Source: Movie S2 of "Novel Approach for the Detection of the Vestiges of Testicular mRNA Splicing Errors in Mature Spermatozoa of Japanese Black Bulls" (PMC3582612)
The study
The authors work with Japanese Black bulls used for artificial insemination. They analyse ADCY10 mRNA (it codes for an enzyme that makes cAMP, a regulator of sperm motility) in testis and in spermatozoa, and they also score sperm motility for individual bulls.

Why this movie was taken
It is a record of the motility of one bull's semen (bull #1), made immediately after thawing and before any washing. The ejaculate had been diluted in an egg yolk-Tris-citrate extender with glycerol and frozen in 0.5-mL straws. The spermatozoa are unlabelled and there is no experimental treatment besides freezing and thawing. Single bright-field view on a heated stage at 38.5°C, CCD camera and DVD recorder; the dark marks on the beige background are spermatozoa, and the black bands at left and right are outside the image. No clock or scale bar is visible in the first and last frames; frame interval, magnification and real duration are not stated.

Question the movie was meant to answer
What is the motility of this bull's spermatozoa just after thawing, in terms of how many move and how many move progressively?

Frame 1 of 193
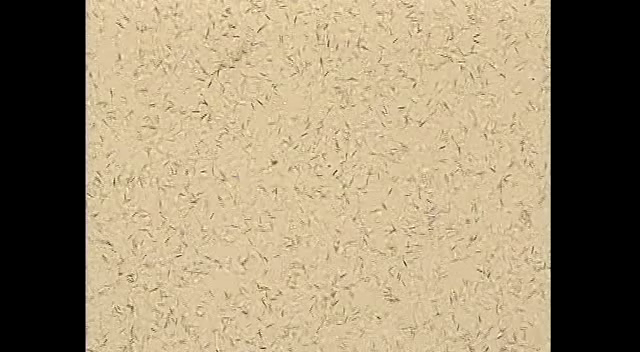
Each bull spermatozoon is a swimming cell with a flattened head carrying condensed DNA, a midpiece packed with mitochondria, and a long flagellum. Dynein motors slide the flagellum's microtubules against each other, burning ATP to make the bending wave that drives the cell forward. From other work, bicarbonate and calcium activate the soluble adenylyl cyclase encoded by ADCY10; its cAMP activates protein kinase A, which supports the beat. Freezing and thawing can injure membranes, mitochondria and axonemes, so thawed semen usually mixes vigorous, weak and immotile cells. This movie asks how many of this bull's spermatozoa still swim, and how many make headway; it does not measure ADCY10 or cAMP.

Here the thawed cells form a dense, still unwashed suspension, spread through the whole field and pointing in all directions, with only small local groupings and no large clumps. Short dark marks, probably mainly heads, lie among many paler ones, which probably reflects differences in depth and in how each flat head is turned. Flagella are barely resolved, so the beat itself cannot be judged. Some marks look doubled or striped, possibly from cells moving within one video frame, but a single frame cannot separate live swimmers from dead cells; displacement in later frames must do that.

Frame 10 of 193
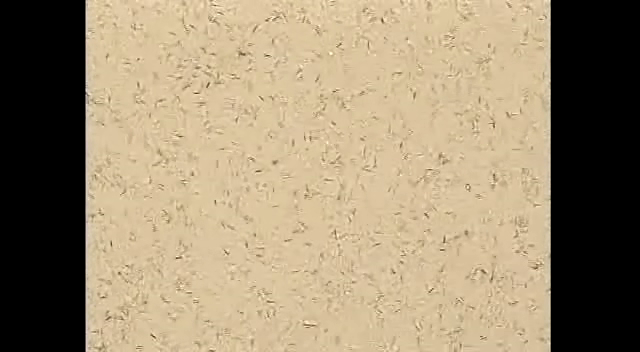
Many of the thawed spermatozoa are probably swimming under their own power, because the arrangement of heads is replaced almost everywhere while passive landmarks barely move. The opening stillness is not a pause by the cells: the first three frames repeat one image, and turnover is strong as soon as the images change. One dark speck near the centre stays in place, although it could lie on the optics. A small ring-shaped particle, possibly an egg-yolk globule, only creeps slightly, so bulk flow there is too weak to reshuffle the cells around it. The heads still point in all directions, which also argues against a common drift. Enough midpieces and axonemes therefore probably survived freezing to make ATP and turn it into a beat.

Individual heads cannot be matched reliably between these images, so straight progress cannot be separated from circling or twitching, and no motile percentage can be given. The field looks sparser now, but the pale cells fade along with the fine background texture, so this is more likely video compression than cells leaving or dying.

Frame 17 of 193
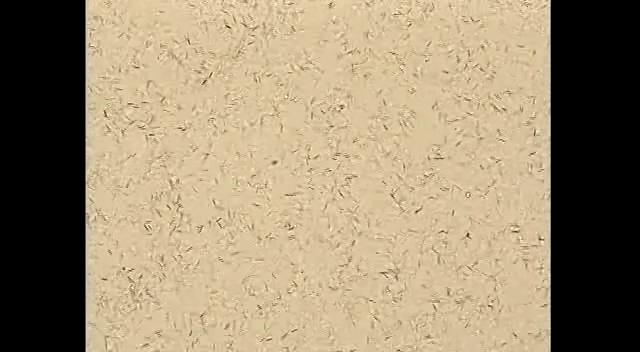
The suspension now looks like a mixture: many spermatozoa are probably still swimming vigorously, while a few barely advance. Most heads change place from one frame to the next, too far to match, yet the ring-shaped particle creeps only slightly, so flagellar thrust remains a better explanation than flow. By contrast, a V-shaped pair of heads left of and below the central speck keeps nearly the same place and angle over the last few frames. These cells may be immotile, stuck to the glass or each other, or beating without progress. Cold-damaged membranes, mitochondria or axonemes could cause this, but compression can also hold an old image in place briefly. Another dark mark, below the ring, hardly shifts at all and could be an attached cell or debris.

Pale marks fade and return within these few frames, which supports the earlier view that apparent sparseness was not cell loss. Overall vigour shows no clear change, and the progressive fraction still cannot be counted.

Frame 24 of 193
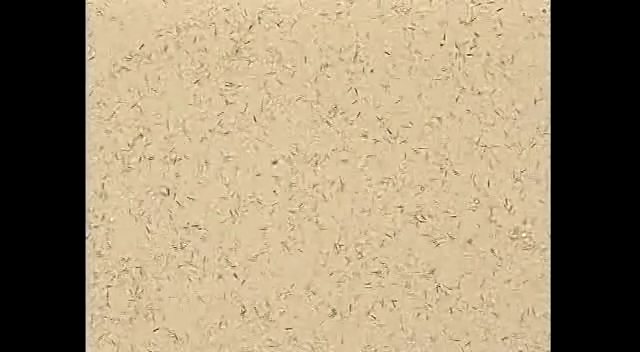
The thawed spermatozoa are still probably swimming vigorously, with no visible loss of pace: most heads are replaced from one frame to the next and keep pointing in every direction. The ring-shaped particle and the dark mark below it now creep the same general way, by about a head length, while the central speck stays fixed. That favours a weak local flow, perhaps stirred by many beating flagella, but it is too slow to explain the turnover of heads. It also makes the dark mark a loose cell or debris rather than something stuck to the glass, correcting my earlier suggestion.

The V-shaped pair is no longer recognisable, so its stillness was brief, or partly compression, and it is weak evidence for cold-damaged cells. A small dark group above the centre stays nearly in place while changing shape, as cells beating without progress might, but overlapping passers-by could look the same. The progressive fraction remains uncountable.

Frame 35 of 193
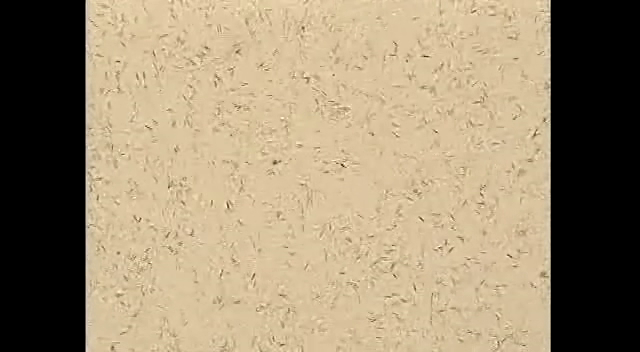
The thawed spermatozoa probably keep swimming without obvious slowing: the head pattern turns over again and again, still pointing in all directions, so many axonemes are still being supplied with ATP. The ring-shaped particle creeps less than about a head length before it becomes hard to recognise, and a bright particle beside it, perhaps also extender material, moves only slightly too. Passive drift therefore still looks too slow to explain the turnover.

The small groups of heads also break up and re-form elsewhere, which suggests that swimmers are crossing paths rather than sticking together; lasting agglutination would have kept the same clusters. A striped patch lies near the group noted above the centre, but it cannot be followed continuously, so it does not strengthen the case for cells beating in place. The paler, sparser look now follows denser frames within this interval, so it probably reflects compression rather than lost motility. Progressive and circling cells remain inseparable.

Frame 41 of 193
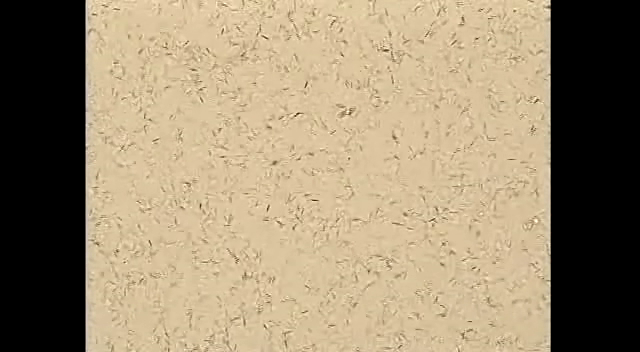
Most thawed spermatozoa probably keep swimming at much the same pace, since the heads around the fixed central speck are replaced from frame to frame, still with no shared direction. Bright rounded particles, perhaps egg-yolk extender material, shift only slightly over the last few frames, so drift remains too slow to explain this turnover.

One small cluster above and to the right of the speck now behaves differently: it stays in almost the same place through this interval while its outline and internal stripes change. My earlier note said this patch could not be followed, but its persistence now favours a real, lasting group. It may be a few spermatozoa stuck to each other, to debris or to the glass, with some still beating so that thrust produces no progress; cold-damaged, sticky membranes could contribute. Passing swimmers could also cause the changes around an inert clump, since no flagellum is resolved. Such clustering looks rare, and the progressive fraction remains uncountable.

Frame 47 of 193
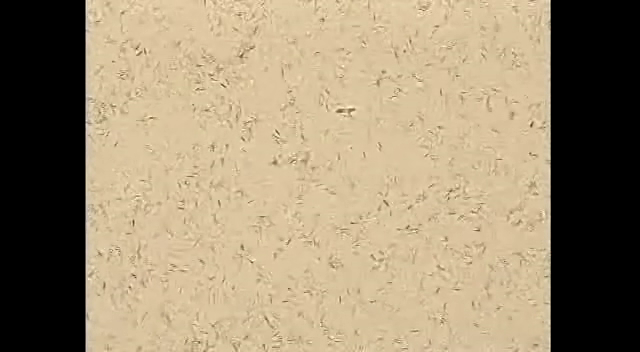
The small cluster above and to the right of the fixed speck now looks like two dark lobes end to end that turn slowly on the spot. From about midway through the interval their shared axis swings steadily from tilted to nearly level, while their position hardly changes. That smooth turn argues against passers-by alone reshaping an inert clump. Each lobe is nearly twice as wide as a typical dark head mark nearby, so these could be heads seen face-on, several heads together, or extender material or cell debris. If they are spermatozoa joined or tethered to the glass, a beating flagellum could give torque but no headway; neighbours' stirring could also turn dead cells or debris.

A separate head below and to the right of the speck keeps nearly the same place and angle for three or four frames before fading, so it may be an immotile or barely advancing cell, as the earlier V-shaped pair may be. Most other heads are still replaced from frame to frame while a bright particle only creeps, so many cells are probably still swimming, without clear slowing.

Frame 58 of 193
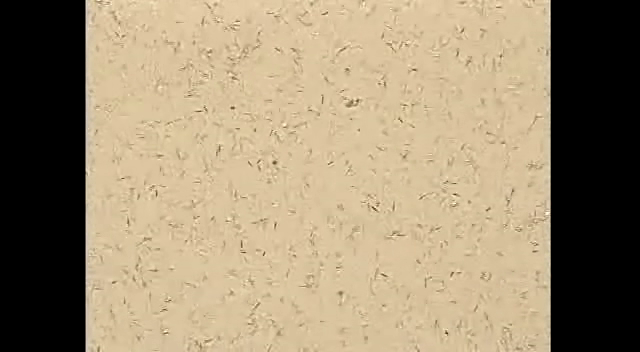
The small cluster is probably a loose body in suspension, rather than something glued to the glass. Its long axis does not keep turning one way: nearly level at first, it tips clearly by about midway, swings back, and ends with a more bent, lobed outline. Meanwhile it creeps steadily by one or two head lengths relative to the fixed central speck. That weakens my earlier idea of tethering to the glass. Spermatozoa stuck at their heads, with flagella pulling in different directions, could rock like this because their thrust partly cancels, leaving little headway. Neighbours stirring dead cells, extender material or debris could do the same, and flagella remain unresolved.

The free spermatozoa show no visible slowing: heads around this cluster are still replaced from frame to frame, in all directions, far faster than it creeps. Most are therefore probably still swimming on their own ATP-driven beat, although straight swimmers still cannot be told from circling ones.

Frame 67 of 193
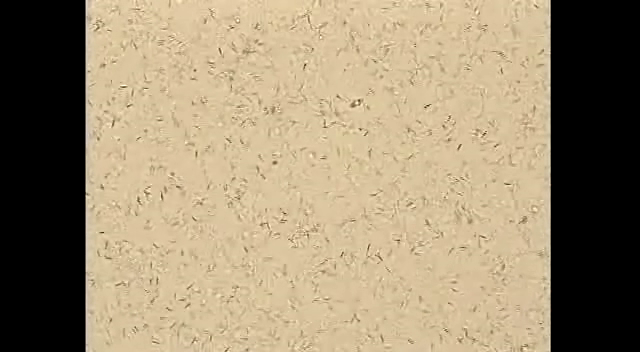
The small cluster stays together and barely advances while its shape keeps changing, so it still behaves as one loose body. Its separate lobes flatten into an elongated form by mid-interval, then it ends more compact and tilted, with a bright gap between dark parts, having crept by less than about a head length. If it is a group of joined spermatozoa, opposing pushes from several flagella could cause this, but so could a passive clump of dead cells or debris tumbling as neighbours stir it.

A second dark body, beside a bright particle near the right margin, also stays roughly in place over the last several frames. It could be an immotile or clumped cell, or extender debris.

Around the fixed speck, most free heads are still replaced between frames without a shared direction, so many cells are probably still swimming, with no visible slowing. The field pales and then fills again within the interval, which reflects compression rather than cells stopping or recovering. The progressive fraction remains uncountable.

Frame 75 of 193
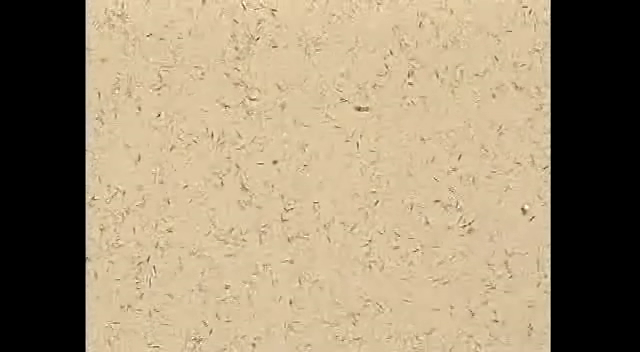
The small cluster turns as one body without making headway. Its axis stays tilted at first, swings to nearly level by just past mid-interval and then remains there, while the bright gap between its dark parts closes. It creeps by about one head length relative to the fixed speck. Unequal pushes from attached flagella could supply this torque if it contains live spermatozoa, but neighbours stirring a dead clump or extender debris remain just as possible.

Near the right margin, the dark body and the bright particle close up until they almost touch, the dark body moving by about a head length. They may be loose debris or an immotile cell being brought together by local stirring, or one tumbling object seen from a new side. Either way, the dark body is not firmly stuck to the glass.

The free heads around the speck are still replaced between frames in all directions, so many cells are probably swimming without visible slowing. Mid-interval paling again reverses, and progressive cells still cannot be counted.

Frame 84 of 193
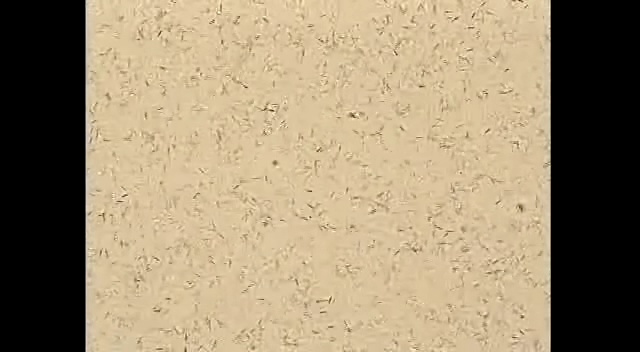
The small cluster still moves as one body: it stays nearly level at first, while the bright gap between its dark parts opens and closes. It then tips slightly, fades, and ends smaller and more lobed, which may mean that it is rolling or leaving the focal plane. In the second half it creeps about one to two head lengths, partly toward the level of the fixed speck, while the dark body near the right margin shifts slightly the opposite way. A single shared flow is therefore unlikely. Local stirring by swimmers is enough to explain this; beating flagella could contribute if the cluster includes live spermatozoa, but its make-up is not resolved.

The bright particle separates from that dark body by mid-interval, so my suggestion of one tumbling object now looks unlikely; they are probably two loose items that brushed past each other.

The free heads are still replaced between frames without a common direction, which suggests sustained swimming with no visible slowing. The progressive share remains unresolved.

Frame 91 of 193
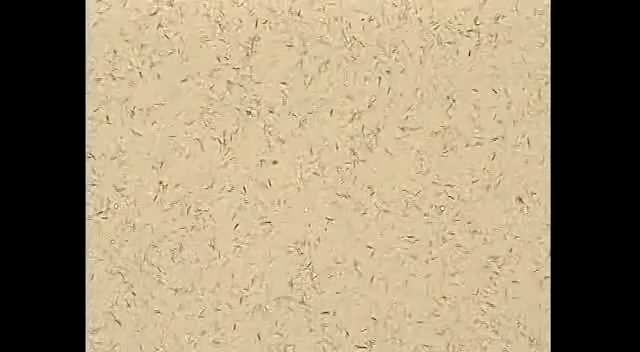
The thawed spermatozoa probably go on swimming without slowing: heads around the fixed central speck are still replaced from frame to frame, with no shared direction. To the left, a second small dark dot holds its place through most of the interval while its neighbours turn over. It could be an immotile cell seen end-on or debris, but its round, unchanging form does not favour a beating cell.

The small cluster fades but does not disperse: a pale, lobed patch still lies almost exactly where it was at the end of the interval, about two to three head lengths long. It is probably drifting or rolling away from best focus, which would make a body pale without breaking it up, and compression may also be removing its detail.

The dark body near the right margin shifts by only about a head length, with a bright particle again close below it, consistent with weak local stirring. Several ring-shaped particles, probably egg-yolk globules, show clearly only in the last frame, most likely because image detail returned. The progressive share remains unresolved.

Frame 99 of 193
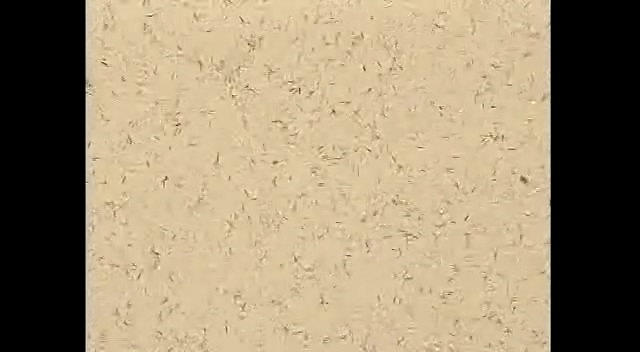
The thawed spermatozoa are probably still swimming without slowing: heads around the fixed central speck are replaced between frames, still in every direction. The field pales, fills out by late in the interval and pales again, too quickly and reversibly to be cells stopping and recovering; compression explains it better.

The dark body near the right margin now travels farther than before, about three head lengths, mostly late in the interval, and the bright particle beside it goes the same way. The ring-shaped particle to their left barely moves, so this is not flow through the whole chamber. Local stirring by swimmers may carry both, or a cell attached to the pair may push it. Their shared path weakens my view that they merely brushed past each other.

The small dark dot on the left creeps by about a head length and looks less round at the end, so it is probably loose, and a weakly moving cell is less easily excluded. The joined cluster cannot be recovered with confidence. The progressive share remains uncountable.

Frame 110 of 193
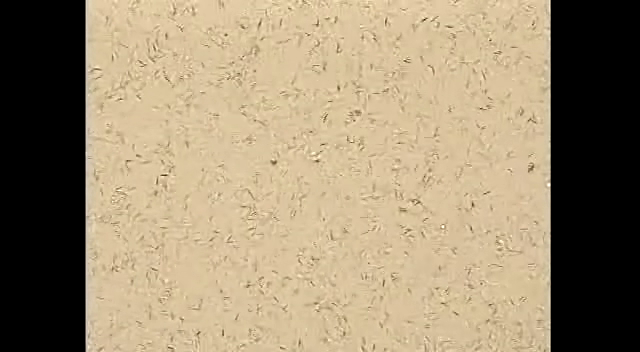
Most thawed spermatozoa are probably still swimming, with no visible slowing: free heads around the fixed central speck keep being replaced, still pointing every way. The suspension pales around mid-interval and refills within a few frames, so this is still image loss rather than cells stopping.

A compact dark group above and to the right of the speck keeps nearly the same place from early in the interval, while its outline changes from striped to smaller and more lobed. It lies within about a head length of where the cluster faded, so it is probably the same body darkening again as it rolls or returns toward focus, although a different clump cannot be excluded. Attached beating cells pushing against each other would fit, as would a dead clump or debris rocked by neighbours.

Near the right margin, the dark body drifts about two head lengths and turns more upright while the bright particle moves off toward the edge. Their widening gap weakens the idea that they are attached. The ring-shaped particle apparently shifts the opposite way to the dark body, which favours local stirring over a shared flow. The progressive share remains uncountable.

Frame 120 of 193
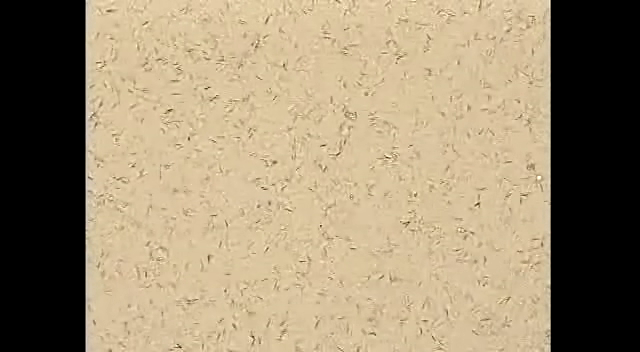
The thawed spermatozoa are probably still swimming at a similar pace, since free heads around the fixed speck are replaced between frames and point in all directions. The suspension thins and refills more than once, again too reversibly to be cells stopping.

The compact group above and to the right of the speck fades around and after mid-interval, then comes back within about a head length of its old place with its contrast reversed: a small ring with a dark rim and bright centre, lobed a frame later. A refractile body that changes depth or rolls would do this, so it has probably passed through the focal plane rather than broken up and re-formed. The ring form suits an elongated body seen nearly end-on, and makes extender material or debris as plausible as joined cells. A curved row of heads below it appears only at the end; these may be passing swimmers, so recruitment to the body is not shown.

Near the right margin, the dark body hardly moves while the bright particle comes back toward it by one or two head lengths. What is probably the ring-shaped particle shifts the opposite way, which fits local stirring by swimmers, although a loose tether between the pair remains possible. Progressive cells still cannot be counted.

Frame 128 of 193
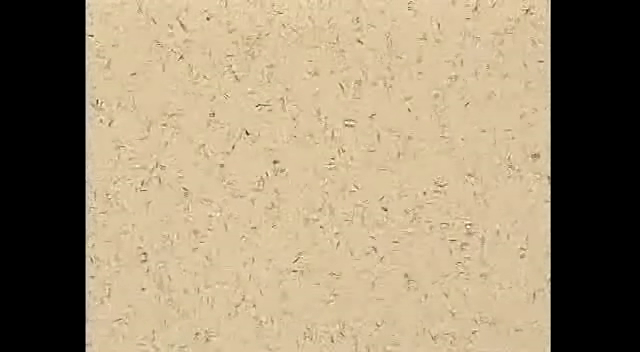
Most free spermatozoa are probably still swimming without slowing, because heads are replaced between frames in every direction while a few marks beside them hold their place. A tilted head left of and above the central speck keeps its place to within about half a head length, and much the same angle, over the last five frames; it was not there at the start of the interval. A nearly level head farther above it does so for the last three. Free neighbours are replaced meanwhile, so these are candidates for immotile spermatozoa that swam or drifted into view, although compression can repeat an image.

The cluster becomes a nearly level pair of parallel dark bars with a bright gap, and holds that form from mid-interval while creeping about one head length toward the level of the speck. Its steadiness makes vigorous beating within it less likely now and favours a passively carried body. The dark body near the right margin drifts the opposite way by about two head lengths, which fits local stirring rather than a shared flow. The progressive share remains uncountable.

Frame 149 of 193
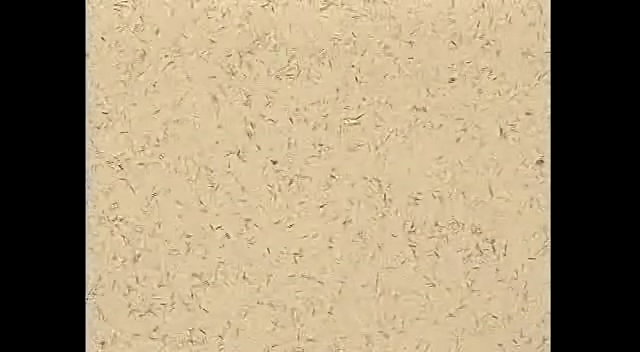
Most free spermatozoa are probably still swimming without visible slowing, because heads around the fixed central speck keep being replaced and still point in every direction. A ring-shaped particle near the left side, probably an egg-yolk globule, wanders about two head lengths and partly comes back, so drift cannot account for that turnover. The dark body near the right margin also ends only about a head length from where it began.

The cluster stays in nearly the same place but does not keep its paired-bar form: within a few frames it shortens to a small tilted ring, spreads again, is compact and bright-centred late, and ends long and nearly level. A rigid elongated body turning end-on and back would give this sequence, so a passively tumbling clump is enough; attached cells pulling against each other could also turn it, and overlapping swimmers could look similar.

The dark body left of and above the speck cannot be followed past the early frames, so its immobility remains unproven. The progressive share is still uncountable.

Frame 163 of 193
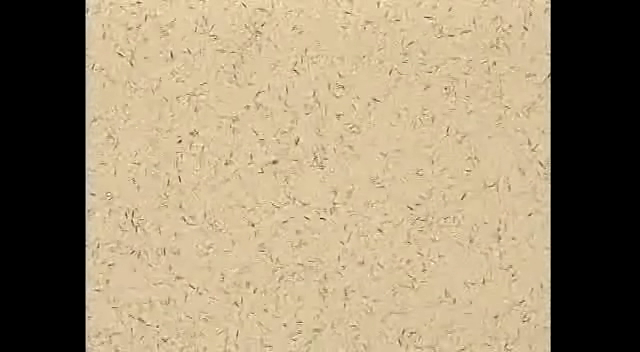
Most free spermatozoa are probably still swimming without visible slowing: heads around the fixed central speck are replaced between frames, still pointing in every direction. A ring-shaped particle near the left margin, probably an egg-yolk globule, ends only one or two head lengths away, so drift remains too slow to explain this. The suspension thins early in the interval and refills within a few frames, again too reversibly to be cells stopping.

The joined cluster shortens from its long, nearly level form to a compact, bent body, and stays within about one or two head lengths of where it began. A few attached cells whose thrusts cancel could do this, but a dead clump rolled by neighbours would look the same.

The dark body at the right margin is no longer recognisable once the field refills; having already lain close to the edge, it may have drifted out of view, so it can no longer serve as a drift marker. The progressive share remains uncountable.

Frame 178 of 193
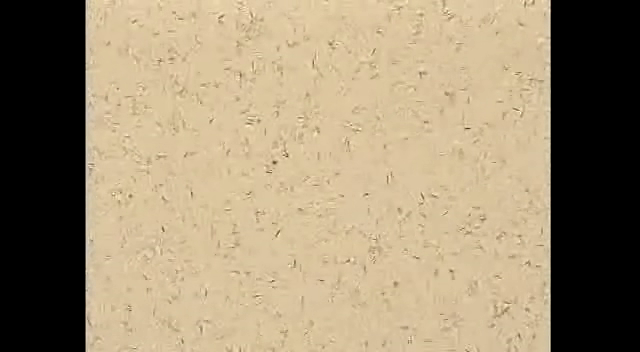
Most free spermatozoa are probably still swimming without visible slowing: heads around the fixed central speck are replaced between frames, with no shared direction. The ring-shaped particle near the left margin, probably an egg-yolk globule, creeps only about a head length toward the speck, so passive drift still cannot explain that turnover. The suspension thins and refills twice and ends thin. Because the globule's sharpness fades and returns too, the final sparseness is more likely lost image detail than cells stopping.

The joined cluster opens from its compact, bent form into a nearly level pair of bars with a bright gap by mid-interval, then tips and becomes lobed, all within about a head length. This paired form resembles one seen earlier, which favours one lasting body rocking or rolling over chance overlaps of passing swimmers. Opposed thrusts from attached cells could drive this, but neighbours rocking a dead clump remain equally possible. The progressive share remains uncountable.

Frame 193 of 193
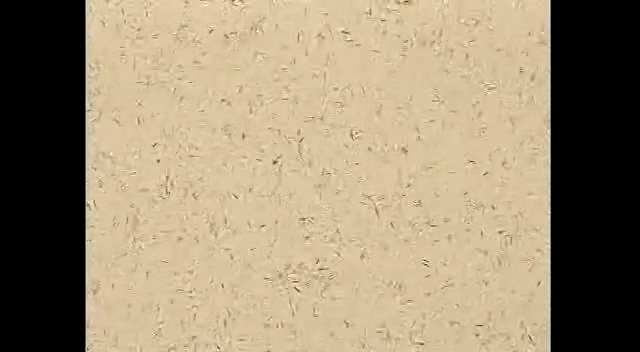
The thawed spermatozoa are probably still swimming at the end much as they were at the start: heads around the fixed central speck are replaced throughout, with no common direction. Enough mitochondria and axonemes therefore probably survived freezing to keep many flagella beating, though flagella remain unresolved. The suspension fills out by mid-interval and thins again, so the final paleness is not evidence of cells stopping.

The joined cluster stays within about a head length of its starting place and ends compact and almost ring-like. Its persistence favours a lasting clump, but opposed flagellar thrust and passive rocking by neighbours remain equally possible. Below the speck, a loose patch of heads becomes conspicuous only in the last frames; it is more likely a brief crossing of swimmers than new agglutination, though the movie ends too soon to tell.

The movie thus supports widespread motility in this bull's thawed semen, but gives no motile or progressive percentage and does not show how ADCY10 or cAMP contributes.

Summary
Each spermatozoon swims because dynein, fuelled by ATP, slides flagellar microtubules into a bending wave. From other work, the ADCY10 enzyme supports that beat through cAMP, probably in part via protein kinase A; mouse sperm without it do not swim progressively (PMC11855772). Frame 1 shows a dense thawed suspension with heads pointing in all directions; frames 1–3 repeat one image, so movement can be judged only from frame 4. By frame 10 the heads are rearranged almost everywhere, and the rate of turnover is the same in all four quarters of the movie, so nothing suggests slowing. There is no common drift, and egg-yolk-like particles creep far more slowly, so most free cells are probably propelling themselves and enough mitochondria and axonemes probably survived freezing. The flagella themselves are not resolved.

A few bodies behave differently. A small cluster of unsettled identity is clear from about frame 36, and a similar patch lies near the same place from about frame 15. It turns and changes shape with little headway, fades around frames 88–99 without dispersing, darkens again by 103–110, and from 119 shows a bright centre with a dark rim. It is probably one body changing depth and tumbling. Near the right margin, a dark body drifts slowly until it is lost by frame 163. The thinning of the field repeats in a regular 12-frame pattern, also found in bull #6's movie, so it comes from the recording and not from cells stopping.

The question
The movie answers the question partly. Motility just after thawing is probably widespread and sustained. Allowing for a drift of about half a head length, 12% of dark marks are still recognisable in place three frames later, against 5% by chance, and 8% against 5% after five frames. The slow dark body, tested the same way, is recognised 81% and 59% of the time. Corrected for this, fewer than about one in ten of the visible marks lasts like a drifting, non-swimming body. In bull #2's washed semen, filmed differently, a closely similar test still finds 46% of marks in place after 12 frames, so stationary cells can be detected. Turnover here is also somewhat faster than in bull #6's thawed semen. Two small marks never move and may be on the optics or glass. Candidate immotile cells appear near frames 14–17, 43–46 and 124–134.

This does not give a motile percentage: pale, rotating or defocused immotile cells would be missed, and compression erases others. It does not show how many cells move progressively either. Heads move too far between frames to be matched, and no time or length scale is given, so straight, circling and twitching cells remain inseparable.

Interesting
1. A cluster rocks, reverses contrast and shortens to a ring without much headway (about frames 36–193). Its lobes are nearly twice as wide as typical head marks. Joined cells may pull against each other, perhaps through freeze-damaged, sticky membranes, or swimmers may tumble a clump of extender or debris. I am fairly sure that it is a lasting body, but unsure that it contains spermatozoa. High-speed, higher-magnification imaging with a viability dye, before and after washing, would test this.

2. Slow bodies drift in different directions at the same time (frames 84, 110 and 128). Beating flagella may stir the fluid locally, which could mix extender and cells; swimming algae are known to carry nearby particles along (PMC4992151). I have low to moderate confidence, because few particles could be tracked. Tracer beads in live, diluted and immobilised semen would test it.

3. Despite the crowding, head orientation is no more ordered across the field than random, neighbours are at most weakly aligned, and most groupings are brief; the patch below the speck at frame 193 appears too late to judge. In other work, bull sperm swim individually in fluids without elasticity and form aligned clusters in viscoelastic ones (PMC5466690), so this extender probably behaves more like the former. I am fairly sure about the lack of a common direction, less about local alignment, because few heads could be measured per frame. Tracking cells at several densities and viscosities, including mucus-like media, would test this.

